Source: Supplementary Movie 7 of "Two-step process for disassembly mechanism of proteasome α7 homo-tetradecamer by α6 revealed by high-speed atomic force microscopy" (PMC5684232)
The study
The α7 subunit of the human 20S proteasome self-assembles into a homo-tetradecamer, two stacked rings of seven α7 each (the double ring). The authors use HS-AFM in tapping mode to image single purified, recombinant protein complexes in buffer and study how α7 and the α6 subunit interact.

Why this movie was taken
It looks at wild-type α7 double rings after α6 was added to the observation buffer (1 µM final). The substrate appears to be bare mica, on which most double rings lie on their side, so the two single rings are seen next to each other. There is one panel and no fluorescent marker: colour shows height, from black (low) through orange to near white (high). α6 is unlabelled. Acquired at 10 frames per second and played in real time; the file repeats many frames. A title card opens the movie, with a 5 nm scale bar; no clock is visible in the frames supplied.

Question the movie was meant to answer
Does α6 interact with the α7 double ring, and if so, where and for how long?

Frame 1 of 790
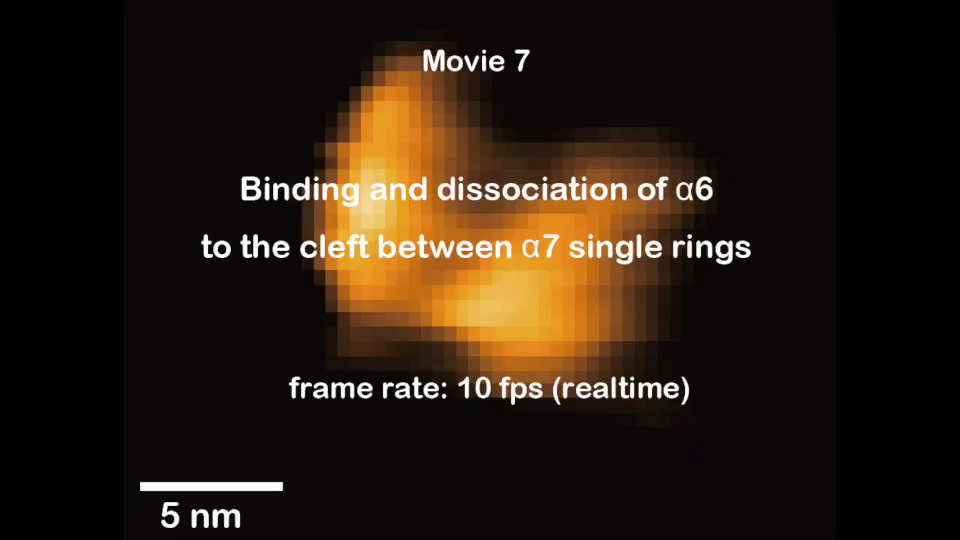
The system is a single α7 homo-tetradecamer, two heptameric rings held together by contacts across their shared interface. In the native human 20S proteasome, each outer ring contains seven different α subunits, with α6 and α7 as neighbours, and caps the catalytic β rings. Alone, recombinant α7 assembles with itself into this double ring. Earlier solution work reported that α6 can disassemble it into single rings, so α6 must reach and weaken some contact. The experiment asks where one α6, roughly 28 kDa and a few nanometres across, docks and how long it stays.

Here the complex appears to lie on its side, so the tip traces the rims of both rings. Two tall ridges, the clearer one about 9–10 nm long, fit ring edges broadened by the tip. They are not parallel: the rings meet near one end and splay apart at the other, leaving a low, V-shaped cleft. The inter-ring interface therefore seems partly open, probably through flexibility or surface adsorption, though an effect of α6 is possible.

The title card names the cleft as the binding site, but that is the authors' reading. No separate α6-sized body stands out in the open cleft, and the high spot near the junction could simply be α7, so occupancy is unresolved.

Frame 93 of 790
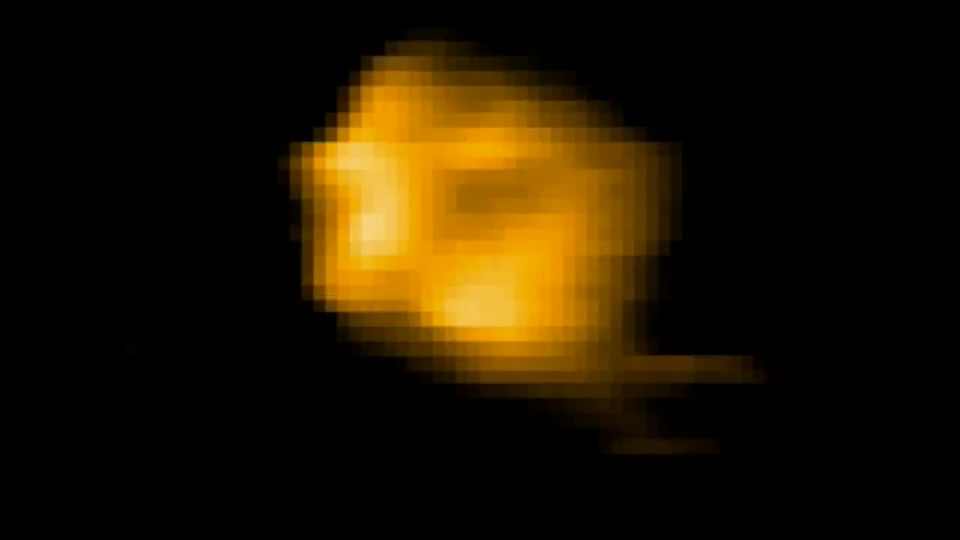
Material has come to occupy the previously open mouth of the cleft between the two α7 rings, the first change here that fits α6 docking. The cleft was still open as the title card faded. Now an intermediate-height bridge several nanometres across joins the splayed ends, leaving only a shallow pit deeper in the cleft. That is roughly what one α6 broadened by the tip would add. At 1 µM, α6 should meet a given complex often, and the splayed rims would probably expose α7 surfaces normally buried between the rings.

Both rings keep their high ridges and their junction, so filling the cleft has not split the double ring. The bridge could instead be α7 itself, if a ring tilted or flexed inward, and one frame cannot establish stable binding. Brief streaks beside the lower ring span only one or two scan lines, so they may be a mobile protein or tip instability, not a bound subunit.

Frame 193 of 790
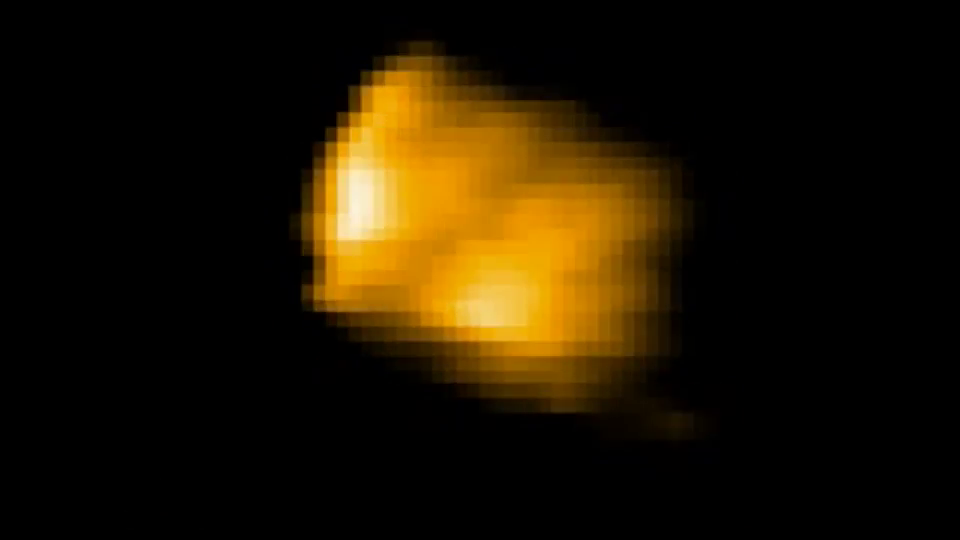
The α7 double ring now holds material in its cleft longer than before, after several shorter fillings and releases, so whatever occupies it binds reversibly and for varied times. The bridge described earlier had gone by the next image. The rings then crowded together for about 0.3 s as the taller one leaned, and a bridge followed for a single image. The V stayed mostly open for about a second, filled for roughly 0.3 s and emptied again. The present filling has now lasted seven consecutive images, about 0.7 s. It is most continuous with the taller ring and separated from the other by a shallow groove.

The crests stay about 5 to 6 nm apart across this last emptying and refilling, which favours an added α6 over rings flexing shut. α6 is unlabelled, though, and the crowded images show that α7 itself can also move.

Protein association rates of roughly 10⁵–10⁶ M⁻¹s⁻¹ would bring 1 µM α6 to a site every 1–10 s, so repeated visits are plausible. Probably α6 makes weak contacts with α7 surfaces exposed by the splay, usually too few to hold it long and, so far, not enough to separate the rings.

The streaks beside the lower ring are more likely a small, loosely held body, since a low feature keeps reappearing there; its identity is unknown.

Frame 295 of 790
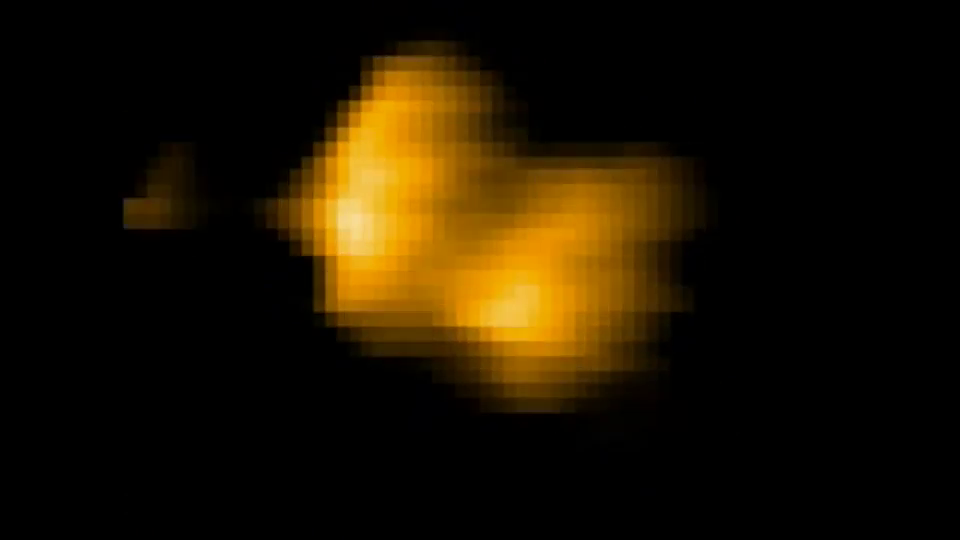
The long-held material leaves the cleft within one image, and the double ring then takes a series of much shorter visitors, so α6, if it is the occupant, repeatedly samples one site and usually leaves at once. In the same image in which the cleft emptied, a low body appeared on the mica beyond the taller ring's outer side and stayed for about 0.3 s. It could be the departing α6, but no path between the two is visible.

The cleft has since filled clearly at least five times, each time for a single image of about 0.1 s, with open spells of a few tenths of a second to about a second between. Some visitors filled the V from ring to ring. One crossed the mouth as a ridge-high bridge on only a scan line or two, and the latest formed a lower arch over a pit, perhaps an α6 caught arriving or leaving, though tip instability could do the same. It has gone and the cleft is empty now.

The crests stay about 5.7 nm apart whether the cleft is filled or empty. Current occupancy therefore does not hold them apart, and these visits have not split the double ring.

A low body lies beyond the taller ring again, where that ring bulges toward it. It may be a diffusing α6, but nothing links it to the last visitor.

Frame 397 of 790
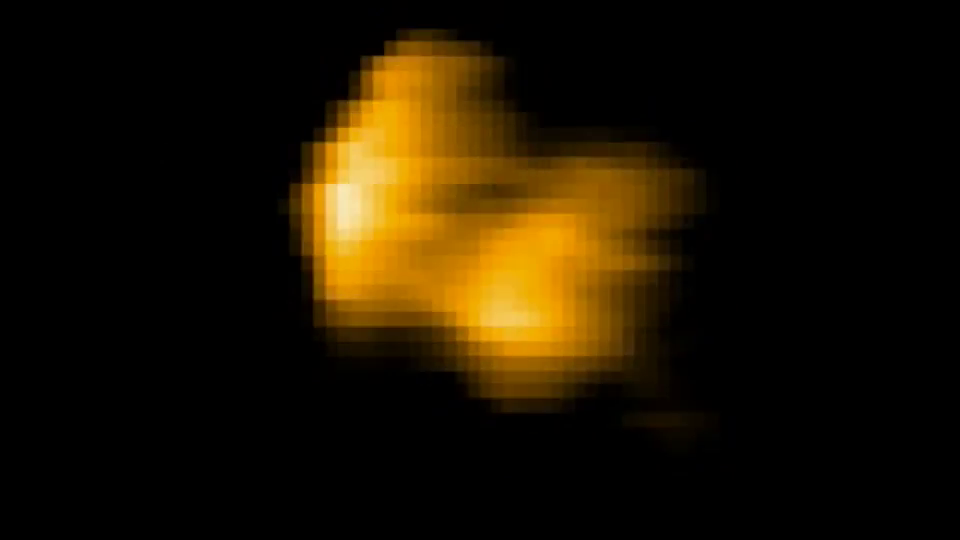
The α7 double ring takes several more short-lived visitors in its cleft and is now perhaps caught with another, consistent with α6 binding reversibly between the rings. The cleft first stayed open for about 0.7 s. A low filling then spread across the mouth for one image, while the body beyond the taller ring lay beside that ring, and both were gone in the next. Later contacts included two bridges nearly as high as the rims that crossed the mouth on only a few scan lines, and a broad shallow filling just before the present image. None of these contacts lasted beyond about one image. Now material spans the mouth on only a few scan lines, ending abruptly at a low pit, which suggests a contact well under 0.1 s, though tip instability remains possible.

The α7 rings also moved. The tallest point of the taller ring shifted briefly toward the junction, and the lower ring's crest sank for roughly 0.3 s before recovering, probably by tilting, so not every height change in the cleft need be α6. The rings remain joined.

A low feature at the lower ring's outer corner keeps returning, supporting a loosely held protein there, identity unknown.

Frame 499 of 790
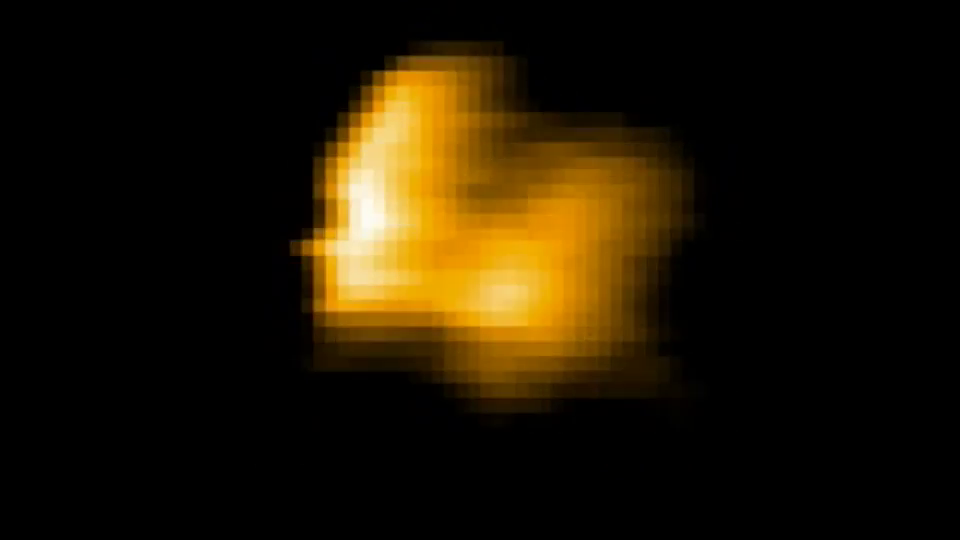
The α7 double ring takes at least three clear visitors in its cleft, loses each within about one image, then stays mostly open, again as expected if α6 binds weakly and leaves quickly. Soon after the last note, material filled the V from ring to ring, nearly as high as the rims and broadest against the taller ring, and had gone by the next image. Two similar fillings followed within about 1.5 s. A streak as high as the taller crest then crossed the cleft on one or two scan lines. Since then the V has had no clear visitor for about a second. Now a low band crosses the mouth over a shallow pit; it is well below the earlier bridges, so it may be a brief contact or just flexing α7.

The rings themselves rock. The junction rose and sank repeatedly, with no lasting step tied to a visitor. Late in the interval the lower ring's crest sank for about half a second while the taller ring stood high, and it has just recovered. The lower ring probably tilted and came back, with contacts at the junction still holding it.

The low body at the lower ring's outer corner spread, then faded to a faint trace, supporting loose attachment.

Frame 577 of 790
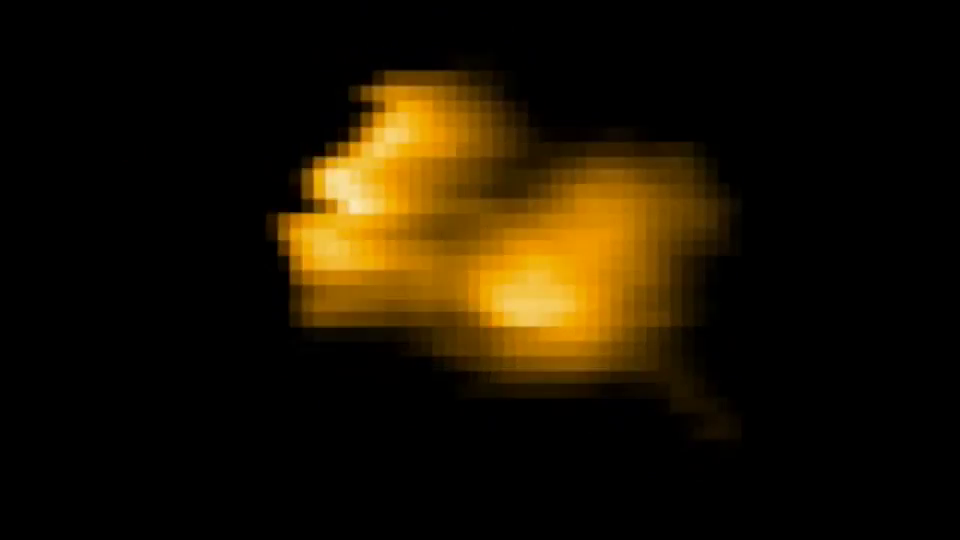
The α7 double ring takes a run of brief visitors in its cleft and releases each, again fitting weak, reversible α6 binding, and then loosens. The earlier visitors filled or arched over the mouth for one image each, with the V open between them. The two clearest rose as high as the taller ring's crest, continuous with that ring and separated from the other by a groove. The last of these had shrunk to a narrow bridge by the next image and has now gone. The taller ring's free end looked lower during these visits, so α7 leaning inward could account for part of the bridge.

The rings now loosen: their crests lie nearly 8 nm apart, against about 5.8 nm over the earlier part of this interval, with low ground between them reaching down to the junction. The taller ring's crest is broken by a sharp step between scan lines, so it probably jumped or tilted mid-scan, though tip disturbance could do this. The loosening follows the last visitor by only about 0.2 s, but one such sequence cannot show that α6 caused it. The rings remain connected, so this is not dissociation.

The low body trailing from the lower ring's outer corner has also returned.

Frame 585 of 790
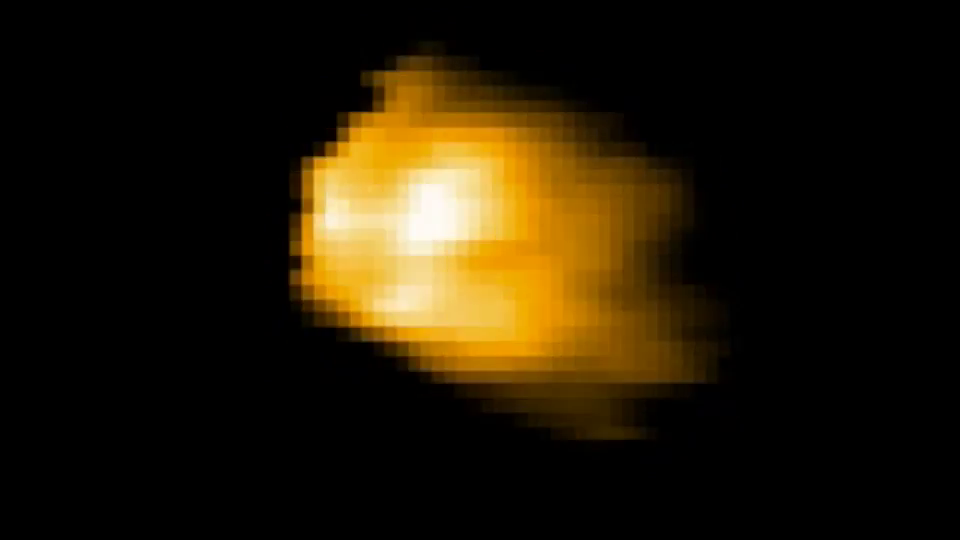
The double ring abruptly reorganizes, and this differs from the earlier visits to the cleft. It first rocked: the taller ring's crest recovered as one continuous ridge, then broke again by the next image, with its junction end displaced outward and the cleft deep and empty. The loosened state therefore came back rather than passing at once. About 0.1 s later the groove has gone and the tallest point of the complex stands where it had been, with a second high patch nearer the junction.

An α6 wedged between the loosened rings could add this height. However, the lower ring has also lost its distinct crest, and its outer side now slopes away as a low, broad skirt. One added subunit would not easily explain that, so the lower ring has probably tipped inward or the whole complex has rolled on the mica, with or without α6 bound. Everything remains one connected mass, so dissociation is not shown, and whether this arrangement lasts will help separate brief docking from lasting rearrangement.

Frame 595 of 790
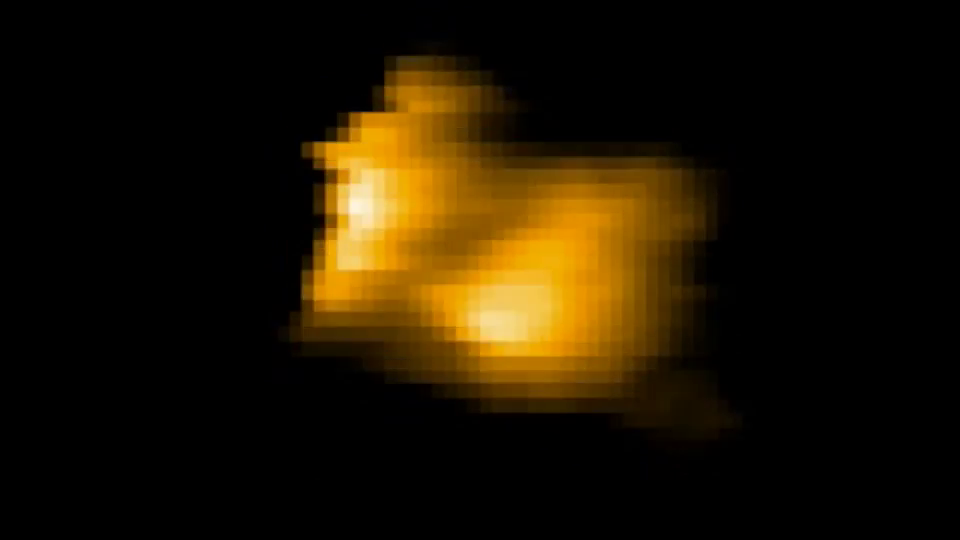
The double ring undoes its reorganization within two to three images, so the crowded arrangement was a passing state. Material first stayed between the rings toward the junction, but without its tallest peak and broken into uneven bands starting abruptly at one scan line, as expected if something there was moving as the tip crossed. By the next image both rings showed separate crests again, with only lower material still spanning the mouth. That too has now cleared, leaving the cleft open.

This fits an α6 held for roughly 0.2 to 0.3 s and released, perhaps with the lower ring tipping around it and springing back. A brief rocking of α7 alone remains possible, but the quick recovery weakens my suggestion of a lasting roll.

The rings return to the loosened form seen just before: low ground runs between the crests down to the former junction. They probably now hold fewer contacts with each other, but intermediate-height material still connects them, so this is not dissociation. The faint body at the lower ring's outer corner is back.

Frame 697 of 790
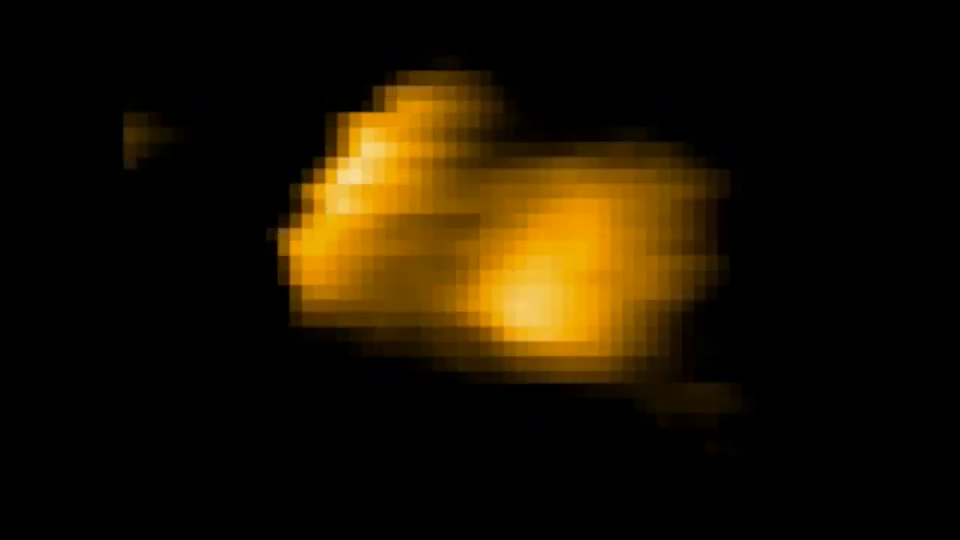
The α7 double ring alternates between a tighter and a looser arrangement while few visitors enter its cleft. For the first half second its crests stayed loose, about 7 nm apart. The taller ring then regained a continuous, high crest, its base rejoined the other ring, and the spacing fell to roughly 6.4 nm for about a second. The looseness then returned for more than a second. Bridges crossed the cleft only on single scan lines or a few, so they may be contacts of milliseconds or tip instability.

The clearest change follows: the taller ring sank below the other ring's height and its junction end swung outward, leaving a groove close to the mica along most of the interface. This is the nearest the rings come to parting, but a low strip still joined them. By the next image, about 0.1 s later, the taller ring stood high again, and the gap soon filled almost to rim height. Now it has sunk and swung out a second time, less far, with intermediate-height material in the gap. It probably tips toward the mica, pivoting on the remaining contacts.

Earlier α6 visits may have weakened the interface, but the tip's repeated tapping could also rock the ring. A low body has appeared well beyond the taller ring; it could be α6, but nothing ties it to the complex.

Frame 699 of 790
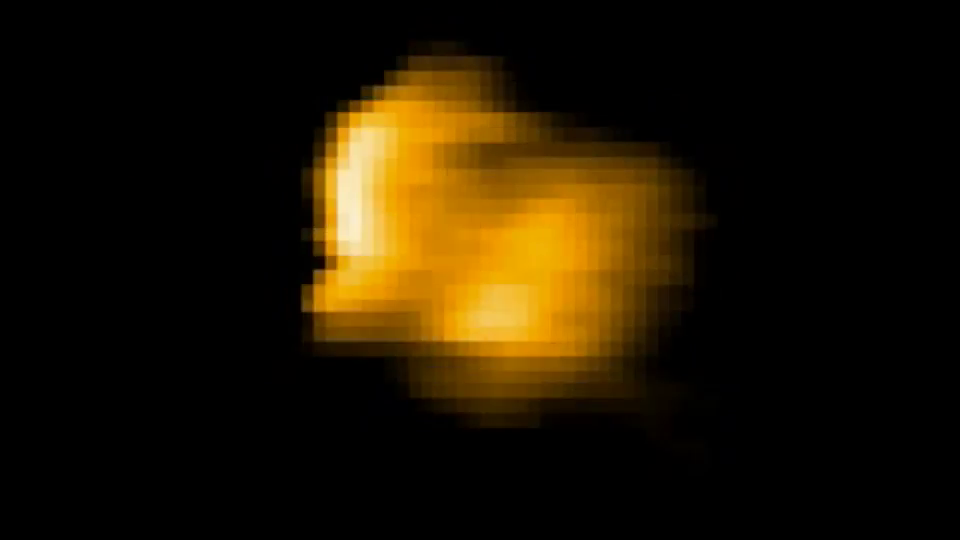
The α7 double ring snaps back from its loosened state to a compact one within about one image, roughly 0.1 s. The taller ring rears up, its crest now high and continuous along most of its length, while the end that had swung outward moves back in. The other ring's peak shifts toward it, and material rises nearly to that ring's crest across the former groove, leaving a shallow pit toward the mouth.

Because both rings have moved closer, closure by α7 rocking on the remaining contacts probably explains much of this filling. An α6 docked between them could add to it, as I suggested for the similar crowded state earlier, but no separate body stands out. The low body beyond the taller ring has vanished; it may have bound or simply diffused away.

The taller ring's inner end drops abruptly between scan lines, so it was perhaps still moving as the tip crossed. If α6 is holding the rings, the filling should outlast this image.

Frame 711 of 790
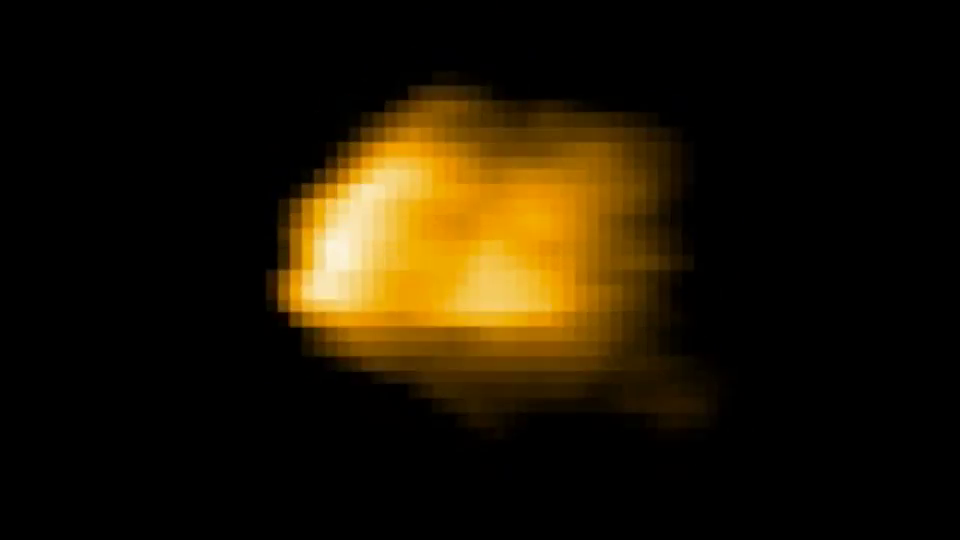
The double ring lets go of its compact state, reopens, then fills again with its rings rearranged. The filling in my last note failed the test I set: by the next image the V was open to its mouth, so closure by α7 rocking or an α6 contact of about 0.1 s both fit it. The interface then loosened, with low ground running down to the junction.

The new filling looks different. The taller ring has pivoted, its junction end swinging outward and its free end leaning toward the other ring. Yet the wider space at the junction has risen nearly to rim height, and stays high over two images. Rings simply closing together would not readily fill a gap that widens there, so an α6 wedged between them is the better guess, though tilted α7 could still contribute.

Both rings drop abruptly at the same scan line, so the whole complex may have shifted mid-scan. It remains one connected mass, and the low body at the lower ring's outer corner is back.

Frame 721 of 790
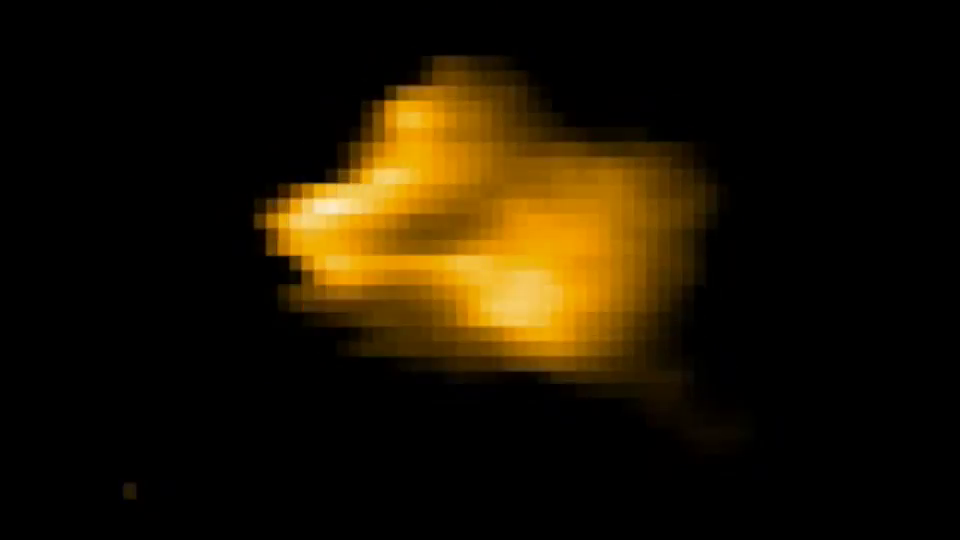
The double ring loses most of the filling between its rings over about two images, and the taller ring becomes unstable. A low groove opened first, while a lower, uneven bridge remained near the former junction. That groove has now deepened into a pit, and the bridge has narrowed to a few scan lines running to the lower ring's peak. Anything wedged there, α6 or tilted α7, therefore held for only a few tenths of a second, so my α6 guess is no stronger, though it still fits a brief, weak contact.

The taller ring's crest has broken into offset segments, its junction half jutting farther outward, while the lower ring keeps a compact peak. The taller ring was probably swinging as the tip crossed, with few contacts left to steady it, although tapping could be pushing it. A low skirt that spread beyond the junction has largely gone; it could be departing α6 or a loose α7 edge. The bridge and intermediate-height material toward the mouth still join the rings, so this is loosening, not shown dissociation.

